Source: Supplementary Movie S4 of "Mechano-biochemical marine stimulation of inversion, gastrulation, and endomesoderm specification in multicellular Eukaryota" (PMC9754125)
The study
The authors expose sea anemone embryos and colonies of the choanoflagellate Choanoeca flexa to water flow imitating gentle shoreline waves, and test how the cell sheets respond and whether myosin II is involved. C. flexa forms an open, curved sheet of cells joined by their collar microvilli; in unstimulated colonies the flagella face the inside of the curve.

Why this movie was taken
It is the vehicle control for the myosin light chain kinase inhibitor ML7. The colony received only ethanol, the ML7 solvent, and was shaken for 2 min at 105 rpm, reversing direction every 2.5 s. The culture contains bacteria that lack the retinal pathway, to remove the light response. Transmitted light on an inverted microscope, no fluorescent marker, greyscale, single panel. Frame interval and scale are not given.

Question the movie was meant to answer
After shaking in vehicle alone, how is the colony curved, on which side are its flagella, and does it move?

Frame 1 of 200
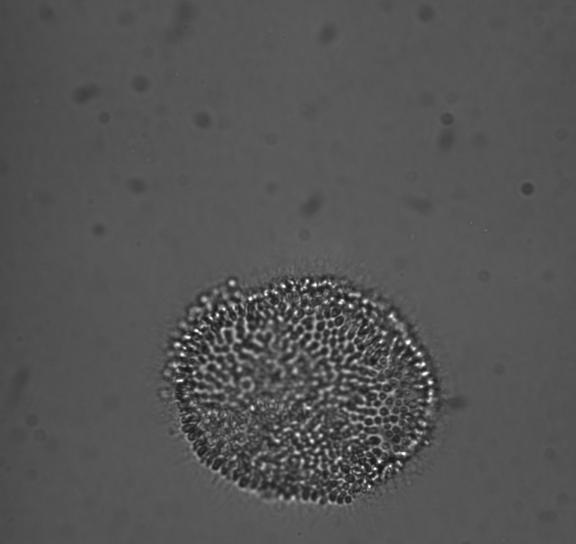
This colony of *Choanoeca flexa* is a single-layered, cup-shaped sheet of choanoflagellate cells, each with one flagellum inside a collar of microvilli, and neighbours hold on to one another through those collars. In other work, relaxed colonies keep their flagella inside the curve and feed well but swim little. When an actomyosin ring at each cell's apical end contracts, the sheet turns inside out, the flagella face outward and the colony swims. Darkness can trigger this through a retinal-dependent pathway, disabled here by the choice of bacteria, so the stimulus being probed is mechanical. With only ethanol present, myosin light chain kinase should be free to activate myosin II.

After shaking, the colony already appears to be flagella-out: fine hair-like projections, probably flagella with some collar microvilli, fringe much of its outer margin into the surrounding water. The sheet is strongly curved, because cells are seen side-on in a tight row around the rim and end-on as a packed mosaic across the middle. This fits an inversion completed before filming, though the frame cannot show the change itself or its dependence on myosin. Whether the outward flagella are propelling the colony needs later frames.

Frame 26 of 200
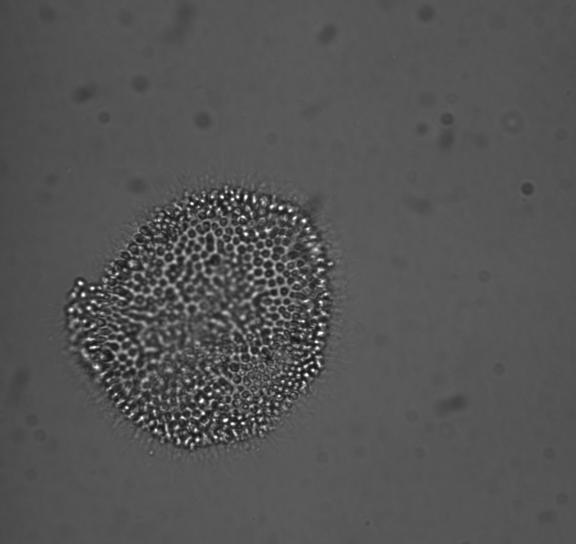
The colony is swimming and spinning as it goes, which fits the flagella-out state. Between stage moves it advances smoothly, by roughly a tenth of its own width every four or five frames. Two larger shifts the opposite way carry free and settled particles along too, so they are the microscopist moving the stage and not swimming. In the last ten frames a settled speck stays put while the colony travels, so the stage is not drifting, and a faint suspended particle ahead of the colony hardly moves, which argues against one current carrying everything and for flagellar thrust, though individual beats are not resolved.

The whole sheet turns by about 50 degrees in 25 frames, fastest at the start, and carries its notched lobe part-way around. Cells along the rim go from side-on to more end-on, so the cup is also tilting; this probably explains its rounder outline better than any change in contraction. Flagella keep fringing the outer margin throughout, so the colony has not relaxed back, consistent with sustained apical tension, which these frames cannot measure.

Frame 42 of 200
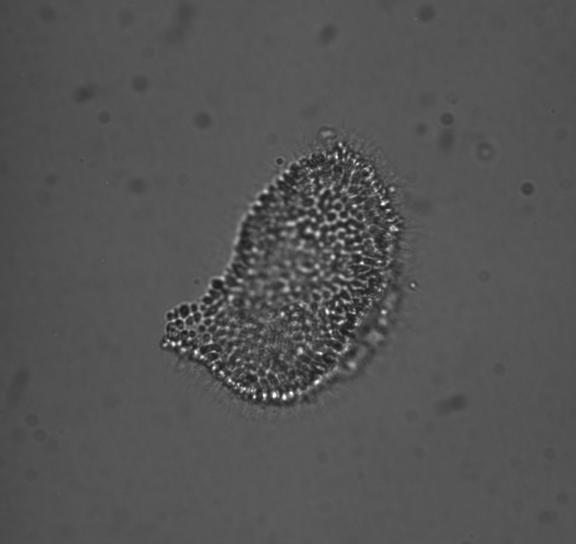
The colony keeps swimming, crossing about a third of its width, and tips as it goes, so its cup now shows in oblique profile. It also keeps spinning in the same sense, by about 24 degrees in 16 frames. The rounded outline narrows to a crescent, first gradually, then clearly from about frame 34, while another part of the sheet emerges out of focus behind the convex side. That fits a rigid tilt better than fresh contraction, though some bending cannot be excluded.

The profile strengthens the flagella-out reading: long projections, probably flagella, stand out from the convex margin, whereas the recessed edge beside the lobe is nearly bare. The lobe's cells, now end-on, remain packed in a mosaic, so the collar links appear to hold as the colony turns.

The surrounding water also points to self-propulsion. A suspended particle ahead drifts toward the oncoming colony, while particles close behind follow at about the colony's own pace. One uniform current could not do both, and settled specks show that the stage is still.

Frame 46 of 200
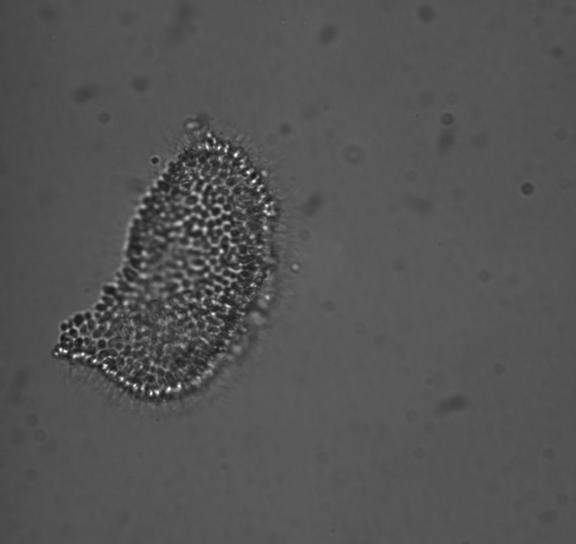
The colony stays flagella-out and keeps turning, by about 6 degrees in four frames, with only modest swimming. It narrows by slightly under a tenth, its lobed edge advancing more than its convex margin, while more cells along that margin and in the lobe turn end-on. Gradual turning of a curved sheet explains this best, though slight bending remains possible. The cells stay packed and flagella still fringe the convex side, so nothing suggests relaxation.

The large jump at the end is a stage move, because free and settled particles jump with the colony. Measured against one distant free particle, the colony gains less than a tenth of its width. A small particle just beyond the convex fringe stays at the same distance from the colony's centre and moves around it by about the same angle as the body turns, so it is probably riding on the fringe, snagged or held in dragged water, and does not by itself report flagellar pumping.

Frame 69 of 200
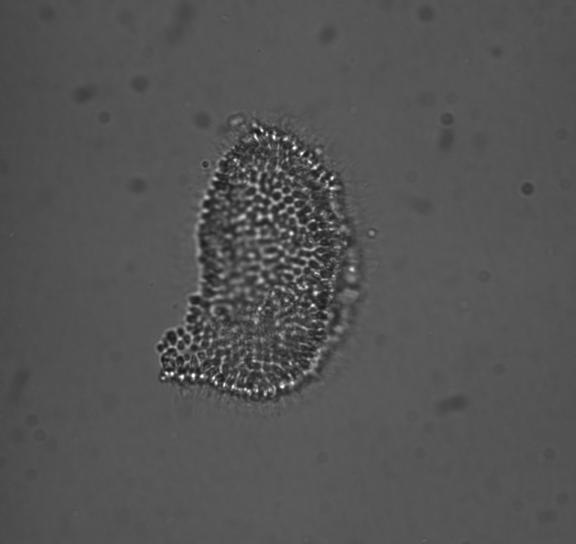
The colony stays flagella-out with no sign of relaxation: long projections, probably flagella, still fringe the convex and lower margins, while the concave edge stays almost bare. Its spin, however, slows and almost stops around frames 52 to 58 before picking up again in the same sense. Translation does not pause: after an early stage shift, the colony travels steadily with its convex side leading, about a tenth of its width every four frames. Settled specks now stay still, so this is not stage drift. Two small nearby particles keep pace with the colony, but farther ones move in various directions, including one ahead that drifts back toward it, so a uniform current does not explain the motion.

Convex-first travel is unexpected. Modelling of *C. flexa* treats each cell as swimming with its flagellum behind it (PMC7616088), which would push a flagella-out cup concave side first. The cup's axis is probably tilted out of the image plane, so only a sideways part of its motion shows.

The outline narrows until about frame 57 and then broadens again, while the out-of-focus sheet behind the convex side fades and returns. This fits a rocking, rotating sheet better than steady contraction. The particle beyond the convex fringe halts its circling when the colony does, so it is probably snagged. Cells remain closely packed, so their collar contacts probably hold.

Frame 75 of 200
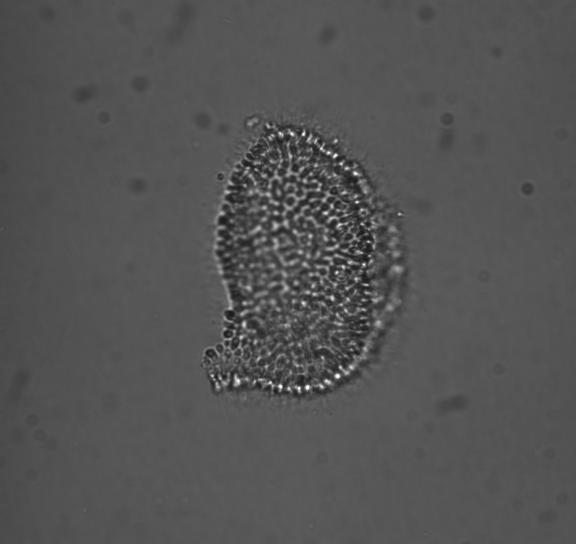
The colony keeps turning while staying flagella-out, by about 9 degrees in six frames, and goes on travelling at its earlier pace, by about a tenth of its length. Its lobed end travels roughly three times as far as the opposite end and becomes foreshortened. The out-of-focus sheet behind the convex side emerges as a much wider band. The colony's total span hardly changes, so the curved sheet is probably rotating and tilting rather than contracting or relaxing.

Two nearby particles move in opposite directions along the flanks: the one beyond the convex fringe goes away from the lobed end, while the one beside the concave edge goes toward it. Both go around with the body at nearly its own angle and distance, so they are probably snagged on the rim or held in water dragged with it. They therefore report the spin rather than separate flagellar pumping. Sustained turning at this size still implies torque from the flagella, though the beats remain unresolved. Fine projections still fringe the outer margins and the cell mosaic remains continuous, so apical constriction probably persists in vehicle alone.

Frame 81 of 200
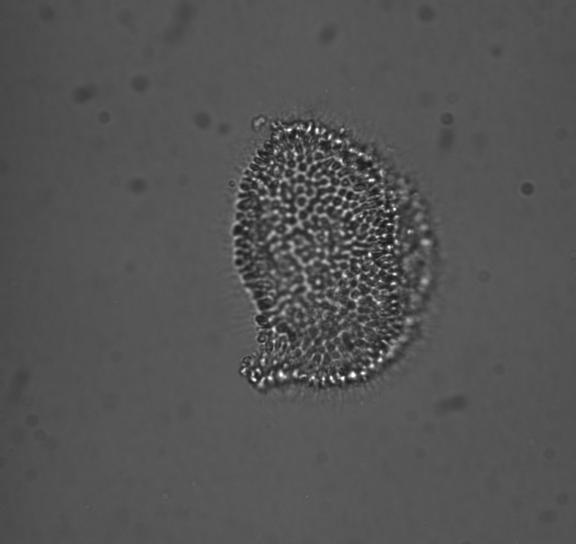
The colony goes on swivelling flagella-out, now nearly pivoting about the end opposite the lobe. The lobed end travels steadily, almost a fifth of the colony's width, while the opposite corner creeps forward and then stalls. The deeper, out-of-focus sheet also shows more beyond the convex side, so the cup is rolling as it swings. An irregular cup with outward flagella probably generates unbalanced thrust, and so torque, though no beats are resolved.

The two neighbouring particles keep moving in opposite directions along the flanks, the one beyond the convex fringe until it is lost from view. Each goes the way the nearby rim goes, as snagged particles or entrained water would, so they add little beyond confirming the turn.

As the central mosaic sharpens, recognisable groups of cells keep the same neighbours. The sheet therefore turns almost as a solid body, its collar links apparently holding, and the lobe's shortening is probably foreshortening. Faint projections may now extend from the concave edge too, so its earlier bareness could partly reflect viewing angle. Nothing suggests relaxation.

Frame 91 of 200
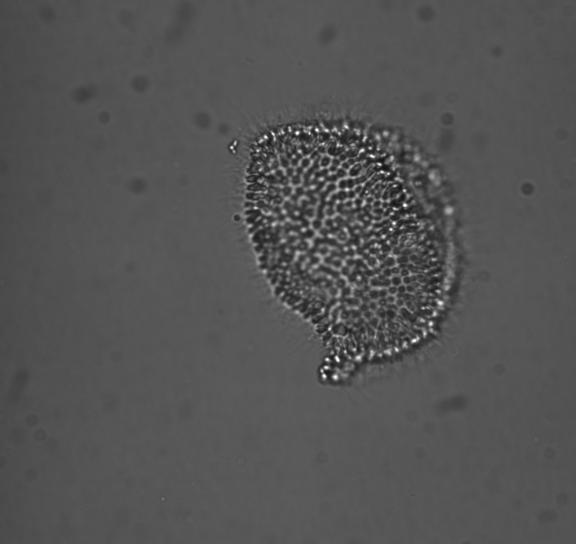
The colony now spins steadily, still flagella-out. Its body turns a little over a quarter of a right angle over ten frames: the lobed end sweeps about two-fifths of the colony's width while the opposite corner moves backward less than half as far. The body's centre advances only about a tenth of its length, so much of the flagellar work probably goes into torque rather than travel. The earlier pivot about the far corner was temporary, because that corner now swings too.

The particle beside the concave edge moves toward the lobe in step with the nearby rim cells, and a small clump keeps pace with the far corner. They could be snagged on flagella or carried in entrained water, so they are weak evidence for pumping.

The sheet also rolls: cells near the lobe on the convex side turn end-on, and the out-of-focus band narrows there. The lobe becomes a small knob, by foreshortening or local curling. Central cells keep their neighbours, overall length barely changes, and flagella still fringe the outer margin, so the colony shows no relaxation.

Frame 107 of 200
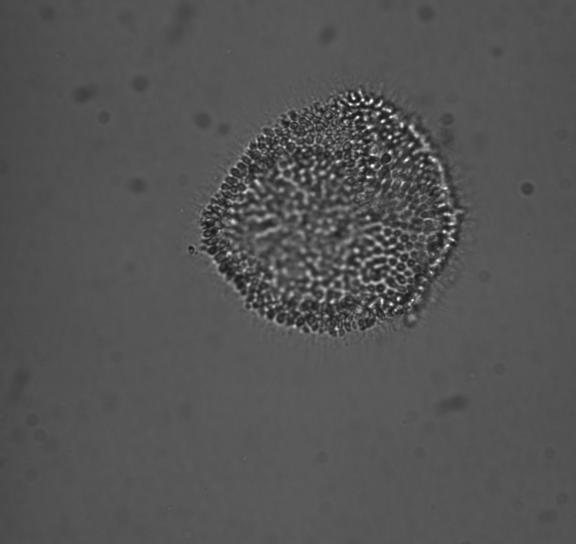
The colony keeps spinning flagella-out and rolls until its cup is seen nearly along its axis. The rim turns by about half a right angle, slightly faster than before, while the outline rounds up. The deeper convex-side sheet comes into focus and joins the rim, and the central cells defocus, as expected for a cup whose floor lies at a different depth from its rim. The lobe stays on the rim as it swings round, reduced to a small blurred knob tucked partly behind it. Reorientation explains this best, though some opening of the cup cannot be excluded.

Flagella now appear to fringe nearly the whole margin, so the concave edge's earlier bareness was probably a viewing effect. Nothing shows the flagella returning inside, so apical constriction probably persists in vehicle alone.

The concave-side particle and the small clump at the pointed corner keep nearly the same spacing and rim positions as the colony turns, so both are probably snagged. The concave-side particle merges with the rim late in the turn, leaving the clump as the marker of that corner.

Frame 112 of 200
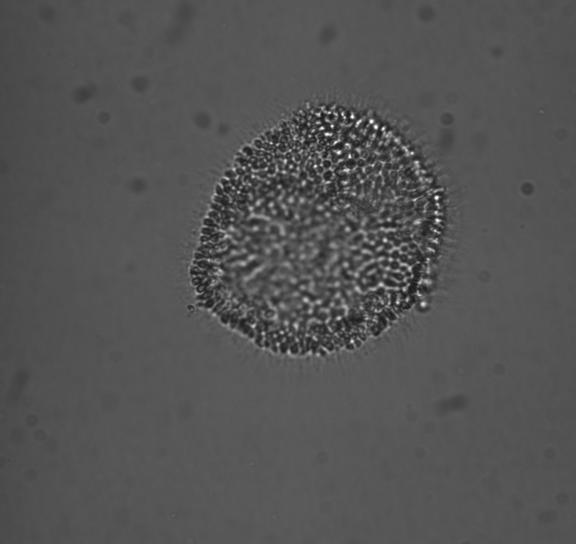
The colony keeps spinning like a nearly solid body, still flagella-out, and shows no relaxation. The rim carries two markers, the snagged clump at the pointed corner and the knob of the colony's own lobe on the opposite side, through about 15 to 20 degrees in five frames, in the same sense as before and at a steady rate close to that of the last interval. Their spacing hardly changes, and a dark cell inside the rim and the blurred cells of the cup floor turn by a similar amount. Collar links therefore seem to transmit torque across the whole sheet with little shear, and that torque probably comes from unevenly directed flagellar thrust, though no beats are resolved.

The pointed corner of the rim blunts and more rim cells come into focus while the colony's span barely changes, so a slight roll explains the rounder outline better than fresh contraction. Flagella still fringe almost the whole margin, consistent with maintained apical constriction in ethanol alone. The body also shifts by just under a tenth of its width. Settled specks stay still, so this is not stage drift, though swimming and water flow are not separated.

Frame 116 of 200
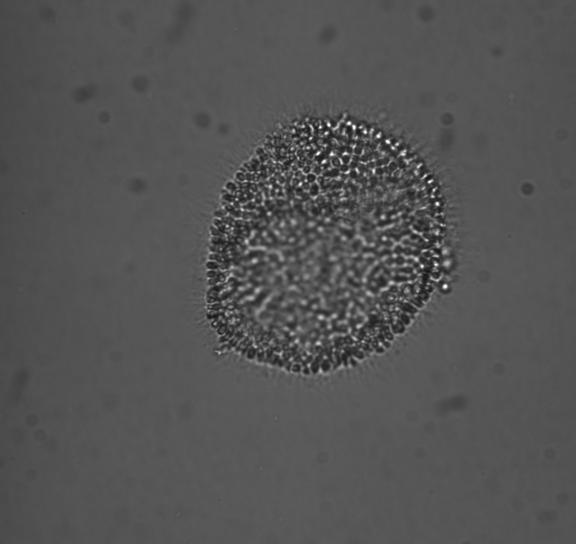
The colony keeps spinning as one nearly solid body, still flagella-out, with no sign of relaxing. The snagged clump and the lobe swing around it by about 15 degrees in four frames, in the same sense and at much the same rate, while their separation changes by only a percent or two. A pair of dark cells inside the rim stays together and turns by a similar angle, as do streaks in the blurred cup floor. Rim and floor therefore turn at the same rate, which strengthens the case that the collar links resist shear through the depth of the cup. The steady rate suggests sustained flagellar torque, since at this size viscous drag would stop a coasting colony almost at once.

The outline looks slightly narrower and longer, mostly because its blunt corner has swung round; contraction is not needed to explain it. The centre also shifts by under a tenth of a width, too little to separate swimming from water flow.

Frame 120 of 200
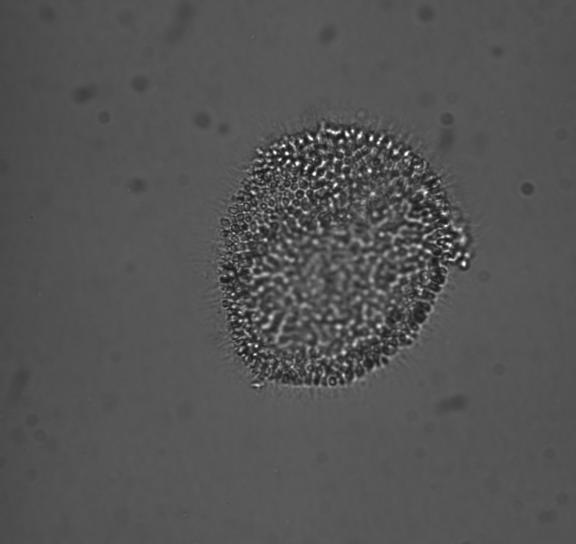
The colony keeps spinning and also rolls slightly, still flagella-out and not relaxing. The snagged clump and the lobe swing about 15 degrees in four frames, in the same sense and at essentially the same rate as before, so the torque on the colony appears steady. Dark cells inside the rim and streaks in the blurred cup floor turn with them, again pointing to cells locked together through their collars.

The roll shows in the sheet: along the flank opposite the lobe, cells change from mostly side-on to end-on rings. The lobe itself, a blurred knob since it swung behind the rim, comes back toward focus as several bead-like bodies, which are probably its cells seen from a new angle. The colony's span barely changes and fine projections still fringe most of the margin, which fits maintained apical constriction in vehicle alone.

Its centre moves only about a twentieth of a width, too little to separate swimming from water flow.

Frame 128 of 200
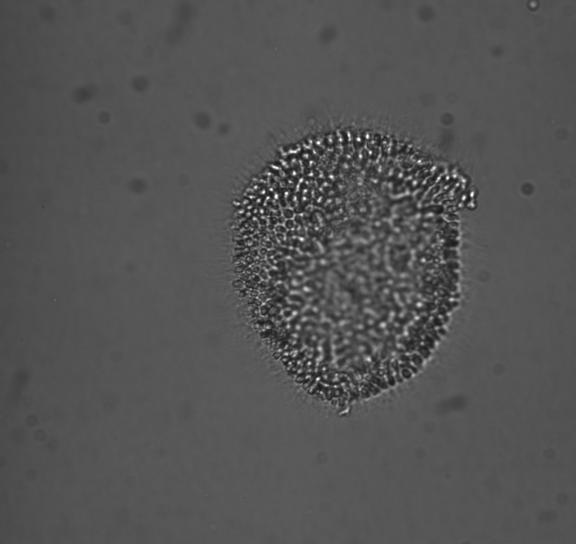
The colony keeps spinning flagella-out at a nearly constant rate. The clump and the lobe swing by a little under 30 degrees in eight frames, close to the earlier pace, while their separation changes by only about 2 percent. The blurred cup-floor cells and the dark rim cells move round with them, so collar links probably still carry torque through the sheet.

Rolling accompanies the spin. At the lobe, elongated rim cells come into focus in rows running straight into its bead-like bodies, forming a beaked lip with a notch beneath it. This confirms the lobe as a protruding flap of the colony's own sheet. On the opposite flank, more cells appear as end-on rings.

Reorientation probably explains the more pointed outline, without requiring new contraction. Flagella still fringe most of the margin, so nothing suggests relaxation in ethanol alone. The centre shifts under a tenth of a width, which could be swimming or water flow.

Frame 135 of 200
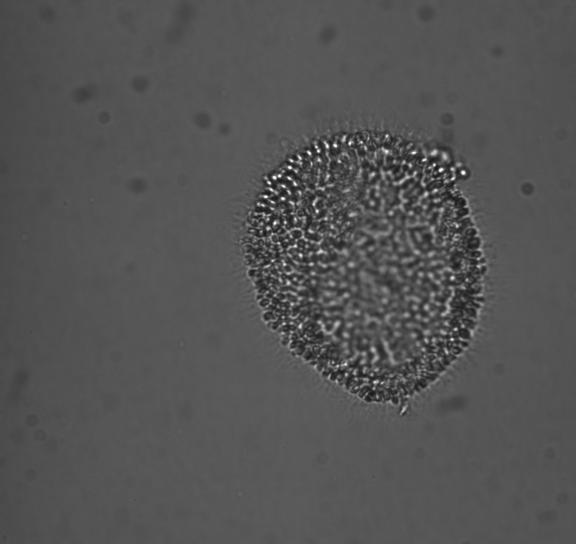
The colony keeps spinning in the same sense, still flagella-out, but somewhat more slowly. The body turns about 20 degrees in seven frames, roughly four-fifths of the previous per-frame rate, and does so fairly evenly. The separation of the clump and the lip is almost unchanged, and recognisable streaks in the blurred cup floor turn by a similar angle, so rim and floor still move as one, with collar links probably intact. The net flagellar torque may have fallen as the cup changed its tilt, or more of the motion may now be rolling out of view.

Rolling is visible: the beaked lip blurs and partly tucks behind the rim, while the flank just beyond it broadens from a narrow row into several rows of cells and bows outward. Reorientation explains this better than local relaxation.

Flagella fringe most of the margin, so ethanol alone still shows no return to the flagella-in state. The body shifts by under a tenth of a width, which could be swimming or water flow.

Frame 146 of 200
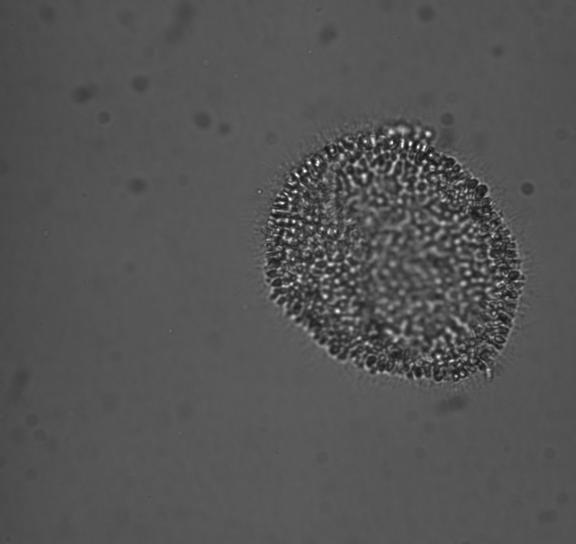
The colony holds its slower spin, still flagella-out, so the drop in rate noted last time was not a brief stall. The rim markers swing almost 30 degrees in eleven frames, evenly, while their separation changes by only about 2 percent. A forked streak and a neighbouring bar in the blurred cup floor turn by about the same angle, again implying that collar links carry torque through the sheet. A lasting change in tilt could have altered the balance of flagellar thrust or the drag, though the frames cannot show which.

The cup also rolls slightly. The beaked lip becomes a blurred string of cells behind a continuous, focused rim, while the broad flank resolves into more orderly rows and the sharp lower corner blunts. Long projections still fringe nearly the whole margin, so the colony shows no relaxation in ethanol alone.

The centre moves steadily by about a tenth of the colony's width, at much the same pace as in recent intervals. Settled specks stay still, so this is not stage drift, and swimming alongside the spin is probable.

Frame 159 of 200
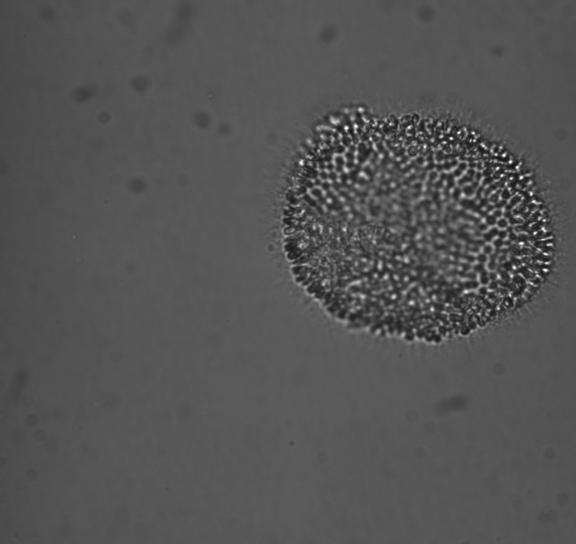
The colony keeps spinning flagella-out at close to its recent rate while the cup rolls over. The beaked lip swings a little over 30 degrees in thirteen frames, and a star-shaped streak in the blurred cup floor follows the same way at a similar rate, so rim and floor still appear locked together by their collars. The clump disappears partway through as its corner rolls out of focus.

On that side, a narrow row of side-on cells gradually gives way to a broad, orderly mosaic of end-on cells, while the opposite rim sharpens into a single side-on row. The lip resolves into rows continuous with the sheet. The shorter, wider outline therefore probably reflects tilt; some bending remains possible.

A speck just outside the fringe circles with the rim, snagged or carried in dragged water. Farther out, suspended particles on several sides of the colony drift toward it, which a single current could not produce. The flagella are therefore probably pumping water, drawing it in around the rim and presumably sending it away along the line of sight. The centre moves steadily about 15 percent of a width, probably by swimming. Projections still fringe most of the margin, so ethanol alone shows no relaxation.

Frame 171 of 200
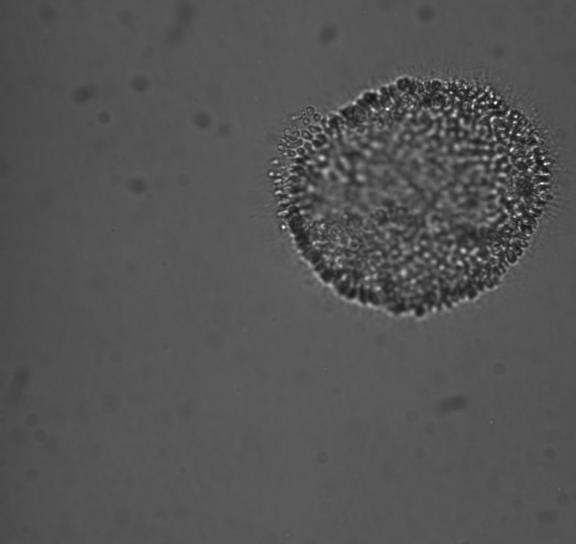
The colony keeps spinning in the same sense, still flagella-out, and stays a connected sheet. The body turns a little under 30 degrees in twelve frames, the same rate as before. The whole colony changes focus abruptly twice, first to a sharp inner mosaic and then to a sharp rim with a blurred floor. Both are almost certainly refocusing, so the sharpening and blurring of cells here does not report rolling.

The different depths clarify the architecture. Cells on the curved wall pack end-on in a near-hexagonal mosaic with no visible gaps, as expected for neighbours joined through their collars. The lip resolves into small rings and beads in loose rows beyond the rim, probably cells of the sheet's edge.

The centre moves steadily by about a tenth of a width, probably by swimming, since settled specks rule out stage drift. Projections remain clearest on the side away from the lip, and nothing shows the flagella returning inside in ethanol alone.

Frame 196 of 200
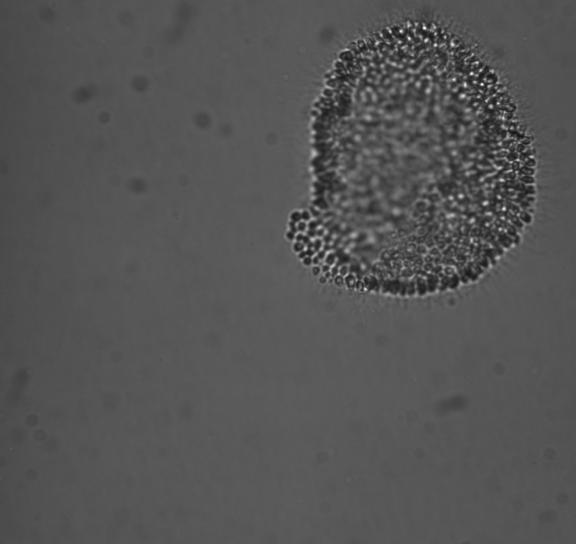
The colony spins on in the same sense, still flagella-out. Its lip swings evenly through about 60 degrees in 25 frames, the same rate as in the last interval. A fine-grained patch of the cup wall travels round with the lip, which again fits a sheet turning as one body through its collar links.

The lip sharpens into a close-packed mosaic continuous with the rim, as expected for a flap of the sheet. The flank beside it straightens and a notch opens between them, through tilt or slight local bending.

The centre ends about a tenth of the colony's width from where it began, but by a path that curves in the same sense as the spin. Settled specks show the stage is still, and steady drift would not curve, whereas thrust turning with the body would, although the changing outline makes the centre uncertain. Suspended particles away from the colony mostly drift toward it, which continues to suggest flagellar pumping. Projections still fringe the convex margins, with no sign of relaxation in ethanol alone.

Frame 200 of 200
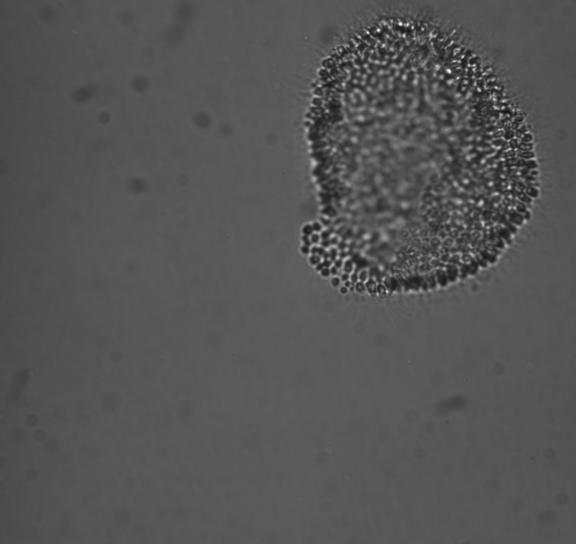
The colony ends the movie still spinning in the same sense, flagella-out, with no sign of relaxing. The lip and recognisable rim cells swing about 8 to 11 degrees in four frames, close to the recent rate, while the body's centre barely shifts, so flagellar work again goes mostly into turning here. Lip, rim and the fine-grained wall patch turn together and the mosaic stays gap-free, so the collar links probably still carry the load. The patch's small rings look finer than the cell bodies and may be collars seen end-on. The notch beside the lip persists without clear change, and fine projections still fringe the upper and convex margins.

In vehicle alone, then, this shaken colony is curved with its flagella outward, rotates persistently and probably swims modestly. Ethanol does not prevent that state, as expected if myosin II remains active, but showing that shaking caused it or that myosin is required needs unshaken and ML7-treated colonies.

